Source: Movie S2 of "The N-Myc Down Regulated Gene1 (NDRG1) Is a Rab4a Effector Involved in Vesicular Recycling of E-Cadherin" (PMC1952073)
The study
NDRG1 is reported to suppress metastasis in prostate and breast cancer, but its exact function was not known. The authors use biochemistry and live-cell confocal microscopy in prostate cancer cell lines and HEK293 cells to ask what it does in the cell and whether it is connected to vesicle transport and to the adhesion molecule E-cadherin.

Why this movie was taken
It follows NDRG1 over time in living cells, with no drug or other treatment described for this movie. HEK293 (human embryonic kidney) cells stably express NDRG1 fused to the red fluorescent protein DsRed2, so red shows where the fusion protein is. There is one panel and one colour. Imaging was on a spinning-disk confocal (Utraview LCI); the methods give a 100× objective. Images were taken at 1 per second; the file has 51 frames. No clock or scale bar is visible in the frames supplied, and the playback speed and pixel size are not given.

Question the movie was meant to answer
How is NDRG1-DsRed2 distributed in living cells, and how do any labelled structures behave over time, in position, shape and relation to one another?

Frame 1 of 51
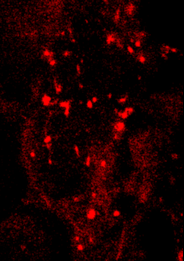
NDRG1 is a soluble protein with no membrane-spanning segment, so it can reach vesicles only by being recruited from the cytosol, through lipids or partner proteins. In these HEK293 cells NDRG1-DsRed2 appears to occupy both pools: a faint, grainy haze fills much of the cytoplasm, and far brighter discrete bodies stand out from it. Many of these bodies border a large, dim region in the upper cell and several lie over it, so it may be a nucleus with bodies above or below it, or organelle-rich cytoplasm. A smoother dim oval lower down, almost free of bodies, is the better nuclear candidate.

The bodies vary in form, with round spots, short rods, close pairs and irregular, branched clusters. That mix would suit endosomes, which in other cells combine rounded vacuoles with tubules that sort cargo such as E-cadherin back to the surface or onward to lysosomes. With no second marker, the compartment remains unidentified, and DsRed2 forms tetramers, so some spots could be aggregates of the fusion protein.

One image per second can help weigh these possibilities. Transport carriers on microtubules should make directed runs, and endosomes should change shape, meet or separate, whereas inert clumps should mostly jiggle. This first frame gives the untreated distribution only; whether neighbouring bodies are joined, fusing or merely adjacent cannot yet be told.

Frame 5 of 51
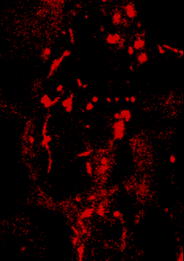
NDRG1-DsRed2 marks a dynamic tubule network within these four seconds, which weakens the idea that the labelled structures are all inert aggregates. Along one edge of the dim upper region, a thin process links an upper cluster to a lower body for about two seconds. It then shortens away from that body, and by frame 5 a thicker strand leans toward a different neighbour. Beside the lower oval, a tubule threaded through a round body reaches up to a branched cluster, and its free lower end advances by frame 5. On the oval's far side, another round body sends up a spike that becomes, a second later, a tubule reaching toward the large cluster; little of it is distinct in frame 5. A rod nearby branches, then swings to a new orientation.

Tubules pulled from endosomes by motors on microtubules would explain such fast, straight growth and retraction, though motors are not labelled here. Other bodies, such as the central pair, barely move. Contact does not prove fusion, and the harsher contrast of frame 5 makes bodies look swollen and the cytosolic haze thinner, so neither should be read as NDRG1 recruitment.

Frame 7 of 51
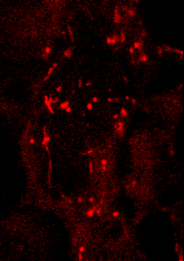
NDRG1-DsRed2 tubules keep remodelling over these two seconds, and at least one seems to break. Beside the dim upper region, a strand joined to a bright head becomes beaded, then a gap opens and the rod lies apart from the head. Beading followed by separation fits membrane fission, as when endosomes release tubular carriers, though a link thinning below detection or leaving the focal plane could look the same.

Farther down, the long tubule threaded through a round body beside the lower oval draws its upper end back from the neighbouring cluster while its lower end advances in both seconds. The round body between them hardly shifts, so membrane is probably being pulled along a microtubule past a more anchored compartment. The cluster meanwhile reshapes into a branched form with a new oblique arm.

One large body now shows a dark centre, suggesting NDRG1 coats the outside of a vacuole, as expected for cytosolic recruitment. Its solid look in frame 5 probably came from the harsher contrast; a ring of small vesicles remains possible.

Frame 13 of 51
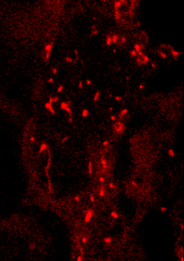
NDRG1-positive bodies can stay parked for seconds and then move suddenly. The central pair holds its place until frame 11; the lower member deforms in frame 12, and by frame 13 the two have moved apart, the upper as a short rod. They were probably neighbours held near each other, not a fused compartment, until motors or a released tether separated them. Beside them, another touching pair blends into one elongated body that grows a beaded tail, compatible with fusion or with overlap below resolution.

The long tubule looks detached from its round body around frame 10, yet forms a continuous arc from it by frame 12. Gaps can therefore close or be only apparent, so the break I suggested at frame 7 is less certain. A short piece near the tubule's upper end then travels away from it over about two seconds, a better candidate for a released carrier. The dark-centred body persists, favouring a coated vacuole.

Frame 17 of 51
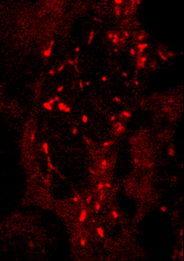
The long NDRG1-DsRed2 tubule changes course. It keeps its arc through frame 15, sprouts a side branch midway in frame 16, and by frame 17 that branch slants past the dark area while the old lower limb breaks into faint remnants. Motors on the tubule may have caught a crossing microtubule. A faint strand above a large lower body lies roughly in line with the branch, but a gap remains, so no connection is shown.

Other bodies move in short, directed bursts. The upper member of the former central pair travels away as a rod for about three seconds, then stops and looks round. This fits a carrier stretched by pulling, although movement during exposure could also elongate it.

The beaded tail leaves its parent by frame 14, probably by fission, and its fragment scarcely shifts for a second. The piece that left the long tubule approaches it from the other side; the fragment then moves to it, and by frame 17 one spot remains, so carriers from two sources may have docked or fused. The parent now shows two lobes, weakening my suggestion of fusion at frame 13. The dark-centred body becomes patchy, so a vesicle cluster is again plausible.

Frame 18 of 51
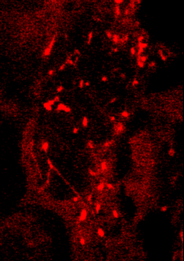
The NDRG1-DsRed2 tubule now spans the gap to the lower strand. Within one second the slanting branch becomes a thin, nearly straight line that meets that strand and runs toward the large lower body. The whole field is displayed about half again brighter from this frame, yet the new link is also clear relative to the haze. Its straightness suggests membrane under tension, probably drawn along a microtubule. It may have grown to meet the strand, or a link too thin to detect may have thickened or come into focus. Contact with the large body is not resolved, so fusion or transfer of contents remains unproven.

The old lower limb is distinct again, forming a three-way junction with the new branch, so its break-up at frame 17 was probably only apparent. At the tubule's upper end, the parent body rounds up and the gap below it widens. That fits fission with recoil, but an earlier gap here closed again. A fainter parallel strand also appears to the side. Most large round bodies hardly move, so remodelling is concentrated in the thin tubules.

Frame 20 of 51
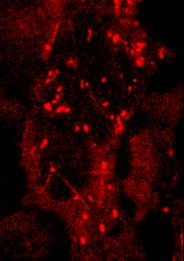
NDRG1-positive bodies separate and form beaded links within the same two seconds. Beside the dim upper region, a beaded strand joins a branched cluster to a lower neighbour in frame 19, then parts, leaving a compact group at each end. Toward the opposite side of that region, one body becomes two spots that move farther apart by frame 20. Both fit fission of endosome-like membranes, although the second may have been two touching vesicles.

Nearby, a rod's tail becomes longer and thinner while its round head moves in the tail's direction, as if a motor pulls the membrane from its leading tip. A patchy body also draws out an arm toward its neighbour.

The three-way junction persists, so it is unlikely to be a chance crossing, and a rounded swelling now marks it. The slanting tubule overlaps a small round body and ends beside the large lower one, still without proven contact. The bodies flanking it barely move, so they may be anchored.

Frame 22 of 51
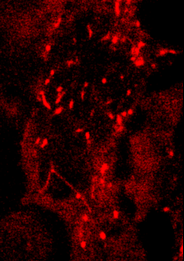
NDRG1-positive tubules give their best evidence so far for fission. At the upper side of the cell, a round body with a long thin tail in frame 20 has lost the link by frame 21. The head stays put while a thicker rod sits near the tail's far tip, still apart in frame 22. Membrane may have been pulled toward the tip until the neck broke, although a neck too thin to detect could remain. Beside the dim upper region, a two-lobed body splits in frame 21, and one lobe moves away as a rod.

A compact neighbour stretches into a long curved rod, and another body extends an arm outward. In the pair now near the cell's middle, the smaller member, the spot left where the two carriers met at frame 17, briefly sends out faint spokes, as if pulled along several tracks, then flattens.

The three-way junction persists. The slanting tubule now bends at the small body on it, so that body is probably attached rather than merely overlapping.

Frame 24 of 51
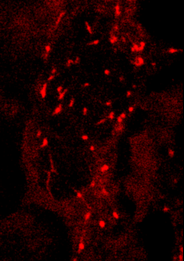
The slanting NDRG1-DsRed2 tubule has probably been cut. It still joins the junction to the small body in frame 23, thinner toward the middle, but by frame 24 its middle is missing, leaving a short spur at the junction and a stub on the body. Thinning, then remnants at both ends, fits scission; the loss exceeds the general dimming of frame 24, although a very thin link could remain. The retained stub supports my view that this body is attached. The other limb lengthens downward, so the network is rearranging rather than collapsing.

Beneath the dim upper region, a tailed body stretches in frame 23 and is two separated spots by frame 24, the stretch-then-part sequence expected of fission. Near the cell's outer edge, the body with the outward arm shifts in the arm's direction, as if a motor at the tip pulled the rest along. A lower body that had been backing away from the dim upper region reverses and runs toward it, elongating on the way and rounding up afterward, so the dominant pull on one carrier can switch within about a second.

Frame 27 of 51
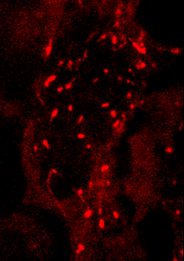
The balance in this interval tips from separation toward joining, as three NDRG1-DsRed2 carriers appear to merge with rounder bodies. At the upper edge of the cell, a long rod travels toward a round body for about three seconds, and by frame 27 the body is larger, with a short tail where the rod approached. Beside the dim upper region, a large body is bridged to a small neighbour in frame 25, then thickens into a compact, two-lobed rod. Near the middle of the cell, a strand becomes a body's tail and is drawn in until the body rounds up. Approach, link and shortening fit membrane fusion better than chance overlap, but shared contents are not shown. By contrast, two rods that meet in a zigzag in frame 25 part one second later.

The long tubule's upper limb collapses by frame 25 to a hook at the junction, while its lower limb lengthens steadily. Membrane released at one end is probably being pulled toward the other by a motor on the growing limb.

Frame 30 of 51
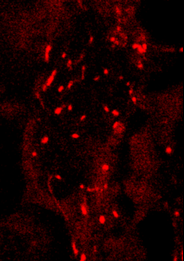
NDRG1-positive membranes now show opposing traffic. Low in the cell, a two-lobed body parts into a rod and a rounder vesicle by frame 28. The two then pass each other over two seconds, the rod heading toward the dim upper region and the vesicle away from it. Passive drift would carry neighbours together, so separate motors are probably pulling them, perhaps in opposite directions along microtubules. At the cell's outer edge, a body stretches along a thin process and then moves outward.

The two-lobed body beside the dim upper region sends out a tail in frame 28, and a small piece lies at its end in frame 29, so the joining I suggested at frame 27 was reversible or incomplete. Below it, another body loses its tail and extends toward the opposite side, as if the dominant pull had switched.

The hooked tubule persists with little further growth. The small body's stub fades, while a beaded strand appears beside it by frame 30, suggesting new connections without proving continuity.

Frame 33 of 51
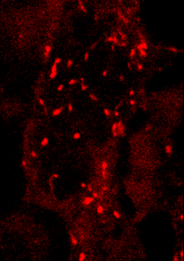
NDRG1-positive membranes keep joining and separating while single carriers cross the cell. Beside the dim upper region, a large rod advances as a small body moves to meet it; by frame 33 they form one bent rod, fitting docking or fusion. Another small body travels across that region for three seconds, thin and dim while moving, as expected if a motor drags it along a microtubule. Across from it, a single body becomes two closely spaced spots in frame 31; by frame 33 one spot remains, with a thin strand leading away, probably membrane being drawn out before or after fission.

The long tubule, still extended in frame 31, loses its lower limb one second later, leaving a short hook. The rod at its far end shifts back along the same line and becomes compact, compatible with scission and recoil, though focal drift could hide part of the limb. The beaded strand breaks up by frame 31, so any connection it made was brief.

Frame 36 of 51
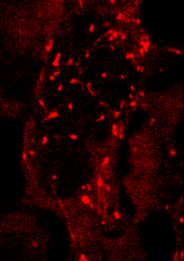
NDRG1-positive membranes regroup again, and the joining I suggested at frame 33 does not last: the bent rod beside the dim upper region parts by frame 34, leaving a wedge-shaped rod and a smaller piece that soon looks two-lobed. The contact was probably docking, or a brief fusion followed by fission. Elsewhere over that region, a rod and a small body close their gap over two seconds, and by frame 36 they form one curved rod, a fresh fusion candidate, lying beside a separate body with a short curved tail.

Low in the cell, a round body stretches and travels past the large body toward the dim upper region for three seconds, while its larger neighbour stays put. This directed run implies a motor pulling it along a track.

The hooked tubule fades in frame 35. One second later, a long, faint strand runs from near its head deep into the lower cytoplasm. Membrane may have been drawn out very thin, or an existing tubule may have come into focus.

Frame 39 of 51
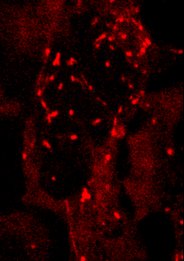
Joining outweighs separation again as NDRG1-positive tubules draw in and small carriers reach larger bodies. At the upper edge of the cell, a long strand stretches toward a small rod that is moving to meet it, then shortens; by frame 39 the pair forms a compact forked body, suggesting docking or fusion. Over the dim upper region, a faint strand is drawn into a spot that becomes lobed. Lower down, a compact body elongates onto the dark-centred body and stays as a spike, while small vesicles gather on the large lower body. None of these contacts shows shared contents.

The curved rod from frame 36 compacts, straightens, then thins behind a small head without splitting, so that joining holds so far. The tailed body beside it keeps its bright head.

The deep strand persists for three seconds, straightening and reaching almost to the lowest body, so it is probably a real tubule under tension. Its upper part vanishes, leaving the head a lone spot, compatible with scission or loss of focus.

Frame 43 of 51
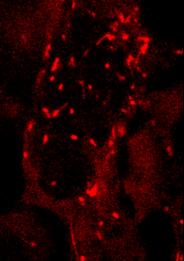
Contacts that looked like joining at frame 39 loosen again, so docking or brief fusion explains them better than lasting merger. The rod formed at frame 36 seems to split: by frame 40 its thin tail lies apart as a short piece, which moves toward the lobed spot by frame 41 while the remnant stays in place. The bright base of the spike beside the dark-centred body slides downward and is apart by frame 41, leaving the spike behind; by frame 43 a strand nearly bridges them again. Low in the cell, a small body also parts from the large cluster by frame 42.

Below the dim upper region, a rod runs toward the lower cytoplasm for all four seconds, turning as it goes, which suggests motor transport along a curved microtubule. Two linked bodies beside that region rearrange late: as their narrow link gives way to a gap, one extends a new tubule from its opposite side, so pull there may have broken the connection.

The tailed body next to the split rod loses its bright head as its tail lengthens, compatible with membrane being drawn into a tubule, or focus loss. The deep strand shortens from its upper end but still reaches almost to the lowest body, consistent with anchorage there.

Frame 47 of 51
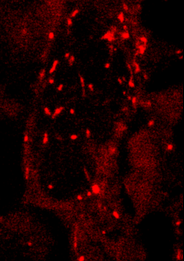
NDRG1-positive tubules switch between stretch and recoil within seconds. At the upper side of the cell, a cluster's tail lengthens and thins in frame 44, lies apart as a short rod in frame 45, is rejoined by frame 46, and is mostly drawn in by frame 47. This could be scission then re-fusion, but an intact neck too thin to detect explains such quick recovery more simply.

Near the outer edge, a body parts from its neighbour late and by frame 47 trails a long thread, as if a motor pulls it away. The tailed body's round head does not return; its signal now spreads along a bright, thin tubule, favouring membrane redistribution over focus loss. Beside it, the split rod's remnant puts out a tail in frame 44 that is mostly gone a second later. The tubule beside the dim upper region shortens, so that pull was brief.

The large lower body rounds up by frame 46, then a thin strand appears pointing at it. The deep strand shortens further from its upper end, while its lower end remains near the lowest body, still suggesting anchorage.

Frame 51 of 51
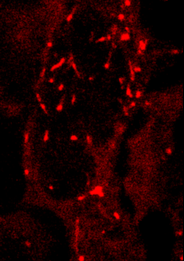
NDRG1-positive tubules turn toward one another and make new contacts as the movie ends. Over the dim upper region, the thin tubule left by the tailed body glides along its own length for four seconds until its tip meets a small pair of bodies. A nearby rod swings round and reaches the same pair at frame 50, then draws back slightly, which favours probing or docking over completed fusion. Below the upper cluster, a nearly stationary spot keeps a tail toward the cluster from frame 48 onward, so this link is steadier than most.

Parked bodies farther down mobilise late. One stretches along the cell edge into a beaded rod, while another elongates and moves into the dim upper region, as motor pulling would predict. The large lower body becomes lobed, and the deep strand lengthens slightly again, so its shortening was not final.

Overall, NDRG1 stays on these membranes through repeated reshaping, as expected of recycling endosomes, but their identity and any E-cadherin cargo remain untested here.

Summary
NDRG1 is a soluble protein that appears to divide between the cytosol, seen as a diffuse haze, and mobile bodies and tubules that are probably membrane. Recruitment from the cytosol would explain this, but the movie does not show recruitment itself. Over 50 s without treatment, labelled tubules stretched, branched, broke and drew back, while rounder bodies alternated between parking and directed runs. At about 15–17 s, one long tubule sprouted a branch that formed a three-way junction; the branch broke by 23 s, and the lower limb was lost by about 31 s. Carriers passed each other in opposite directions at 26–29 s, which suggests motor transport rather than drift. Several apparent mergers at 26–38 s soon parted, so docking or brief fusion is likelier than lasting union. A deep strand seen from 35 s shortened, then lengthened slightly, while between about 38 and 43 s a tailed body lost its round head and became a thin tubule. Throughout, stretching and separation were balanced by joining and recoil, as expected of endosomes sorting and recycling cargo.

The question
The movie answers this partly. It clearly shows NDRG1-DsRed2 in a diffuse pool and in discrete spots, rods, clusters and tubules (frames 1, 17, 36 and 51). These structures change position and shape within seconds: the tubule branches and breaks in frames 16–24, and bodies run in opposite directions in frames 27–30. Neighbours repeatedly meet and part (frames 19–22, 24–27, 33–34 and 39–43), but fusion and fission remain inferences because contents are unmarked and links can thin or leave focus. The movie does not identify the compartment, show E-cadherin, or test whether NDRG1 drives the movement. In the study's companion movies, NDRG1 bodies overlap recycling transferrin, and to a lesser extent E-cadherin, well above chance, so recycling endosomes are a good candidate. Tetrameric DsRed2 may also alter distribution or cluster vesicles.

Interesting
First, the three-way tubule junction lasted about five seconds (frames 18–23), with a small body apparently attached to its branch. Motors pulling along crossing microtubules could shape it; in other mammalian cells dynein and kinesin supply lengthwise tension that supports fission (PMC4021352). I am moderately confident of continuity, less of the mechanism. Labelled tubulin and brief nocodazole treatment would test this.

Second, many contacts reversed within seconds, such as the bent rod that formed by frame 33 and parted by frame 34, and the curved rod that formed by frame 36 and seems to have split by frame 40. This may be brief, partial exchange between endosomes. The reversals are fairly clear; exchange is a guess. Photoactivated cargo in one body, imaged in three dimensions, would show transfer.

Third, the dim upper region carries roughly six to eleven bodies in every frame, whereas the smooth oval below it holds none to four. Nuclei in the companion z-stack are smooth, dark ovals without bodies at mid-height, so the lower oval is the better nuclear candidate. The upper region may be organelle-rich cytoplasm, or a nucleus with bodies above or below it; confidence is low. A nuclear stain, z-stacks, endosome markers and monomeric-tagged NDRG1 would distinguish these, and photobleaching could measure exchange between the pools.

